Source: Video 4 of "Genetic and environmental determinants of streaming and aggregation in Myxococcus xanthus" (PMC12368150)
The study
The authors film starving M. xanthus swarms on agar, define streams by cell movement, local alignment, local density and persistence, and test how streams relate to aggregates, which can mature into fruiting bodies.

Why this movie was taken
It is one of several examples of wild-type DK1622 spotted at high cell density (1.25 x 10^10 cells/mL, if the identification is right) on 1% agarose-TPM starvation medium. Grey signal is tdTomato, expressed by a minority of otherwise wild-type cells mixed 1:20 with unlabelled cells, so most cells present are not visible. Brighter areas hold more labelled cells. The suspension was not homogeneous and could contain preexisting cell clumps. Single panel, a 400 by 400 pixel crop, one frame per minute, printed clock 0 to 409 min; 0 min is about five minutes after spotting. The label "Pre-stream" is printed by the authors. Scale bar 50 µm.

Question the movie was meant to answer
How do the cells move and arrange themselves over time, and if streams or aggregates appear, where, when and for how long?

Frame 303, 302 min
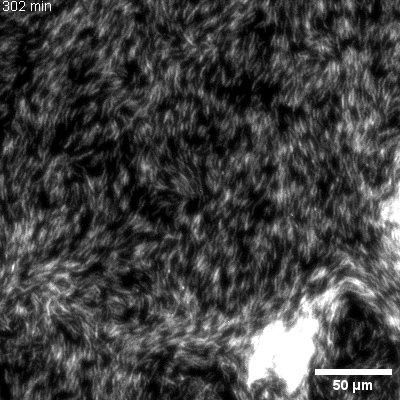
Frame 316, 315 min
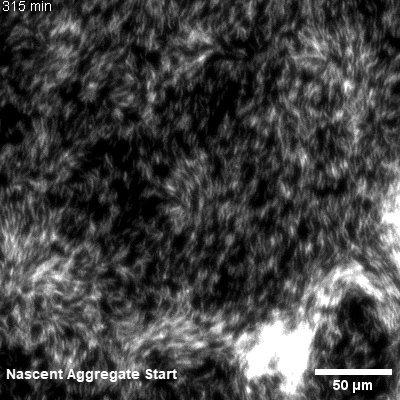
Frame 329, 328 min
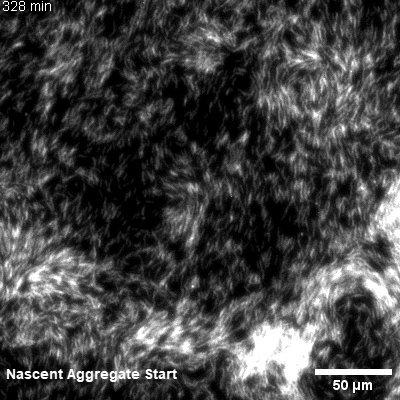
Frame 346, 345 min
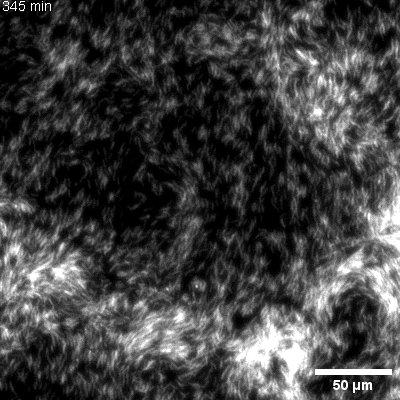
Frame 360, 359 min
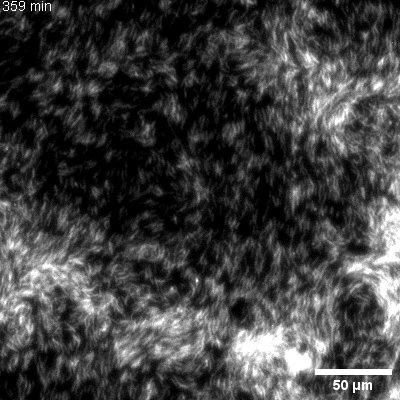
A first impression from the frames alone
The even sheet splits into crowded and sparse regions within roughly 10 to 25 minutes, after hours of stable streaming. Seen: at 303 min labelled cells are still fairly evenly spread. By 315 min large dark areas exist in the middle and upper centre, and by 327 min crowded lower-left, near-mass and upper-right regions stand out together. Inference: at the 2-3 µm per minute given in the notes, a cell could cover only about 25-75 µm in that time, comparable to the emptied regions. Slow mixing by balanced two-way traffic would struggle to do this, so cells may briefly run longer in one direction, or the layer may collapse into thicker patches once density-dependent slowing passes a threshold. This resembles a sudden phase-separation-like switch, with streaming as a long metastable state before it.

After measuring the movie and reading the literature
A starving bacterial sheet splits within 40 minutes
In one movie, a sheet of starving Myxococcus bacteria that had stayed evenly spread for over an hour separated into crowded and thin regions within about 40 minutes, while its cell-scale pattern was reshuffled faster than usual; what changed in the cells was not shown.

What could not be tested comes first. The claim about how cells change their motion needs tracks of single cells, and the dense label here rules that out. The proxy I could run, displacement along the cell axis, did not show longer runs: the estimated spread fell slightly at onset in three of four crops, and in the main movie only returned to its 205-225 min value.

The split itself is seen clearly. Density contrast was flat from 200 to 260 min, crept up from about 265, broke at about 295 and more than doubled between 300 and 330. Total signal barely changed while neighbouring areas moved in opposite directions, and no lasting focus or display jump coincides. Cells were redistributed. The change is fast but has a slow lead-in and a second slow rise. The three other high-density crops rise more weakly, so strong field-wide splitting is 1 of 4 crops.

The main movie also reshuffled its cell-scale texture faster at that time. Eight-minute memory fell from 0.263 to 0.167 in 25 of 29 tiles, including 13 of 14 tiles with little density change, and the fall was twice any placebo time. The other three crops are low at their own aggregate starts and recover, but none beats its placebo times. Only two recordings lie behind the four crops.

Did the reshuffling come first? In the main movie and Video 5, by about 21 min each with bootstrap ranges above zero; in Video 6 uncertain; in Video 2 the order was reversed. The order therefore holds in one recording of two. Net flux predicts local density change best during the split, but only moderately. A growing instability, with reshuffling as its consequence, or cells moving between layers, remains possible.

The source paper shows this field in Fig. 3H. Its Fig. S2 plots a flat stream phase followed by a fast loss of streams at similar times within each of four replicates, and S3 shows the matching averages. It cites spinodal-type aggregation. The nearest paper opened, PMC11754464, links fewer reversals to layer formation. This is therefore a vivid case of a known kind of event. What remains new is the minute-scale time course and the one-recording hint that rearrangement quickens before the sheet splits.

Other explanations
1. Gradual instability or density-dependent slowing with no prior motility change; faster reshuffling is a consequence of net transport. About 30%. For: slow contrast rise from 265-270 lets exponential growth look like a late break; order not reproduced in the second recording. Against: main-movie dip is as large in tiles with little density change (-0.101 vs -0.092) and not related to local density change (rho 0.30, p 0.12; 0.06, p 0.76). In Video 2 the dip does scale with the size of local density change (rho -0.48, p 0.013), which favours this rival there.
2. Layer formation: cells climb or sink, changing the projected texture. About 20%, can coexist. For: raised structures in phase contrast at 300-329 and 350-379. No depth test possible.
3. Dispersal of the old masses supplies the crowded areas. About 7% as main cause. For: saturated area falls from about 280. Against: it cannot empty the sheet (upper left -28%).
4. Scaling, focus or bleaching. About 3%. Against: checks.
First reader's claim that balanced traffic is too slow: not tested, since I have no run lengths.

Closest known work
Nearest opened: PMC11754464 (selected passages). Same: starving cells lengthen reversal time, and fewer reversals promote leaving the uniform layer; a non-reversing mutant makes more multilayer regions. Different: thin layers and mutant comparison, with no timed split of a dense sheet in the passages read.
PMC10654071 (selected passages): initial aggregation driven by slowing inside aggregates and fewer reversals toward them; a burst of motion before streaming, earlier than here. PMC7363006 (selected passages): same behaviours as averages.
Liu et al. 2019 PRL: not opened; title seen in a check, spinodal reading quoted by the source paper in a check.
PMC12368150: source paper, opened; S2-S3 plot the loss of streams and of mid-density area at onset.
Left as new: minute-scale time course of density splitting in this field and the fall in 8-minute texture memory with it, secure in one movie.

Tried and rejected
Claim that memory change precedes the split in all four crops: withdrawn after common-window bootstrap. Claim of a special dip in Videos 2, 5, 6: withdrawn against placebo times. 'Longer runs': not consistent. 'Swarm-wide': narrowed, since dips in the second recording are about 20 min apart (321, 343) and some main tiles show none. Four crops as replicates: rejected, two recordings. Whole-field contrast in other movies: spoiled by saturated clumps. Event windows in a check were chosen from the dips themselves. Checks failed and gave no usable result.

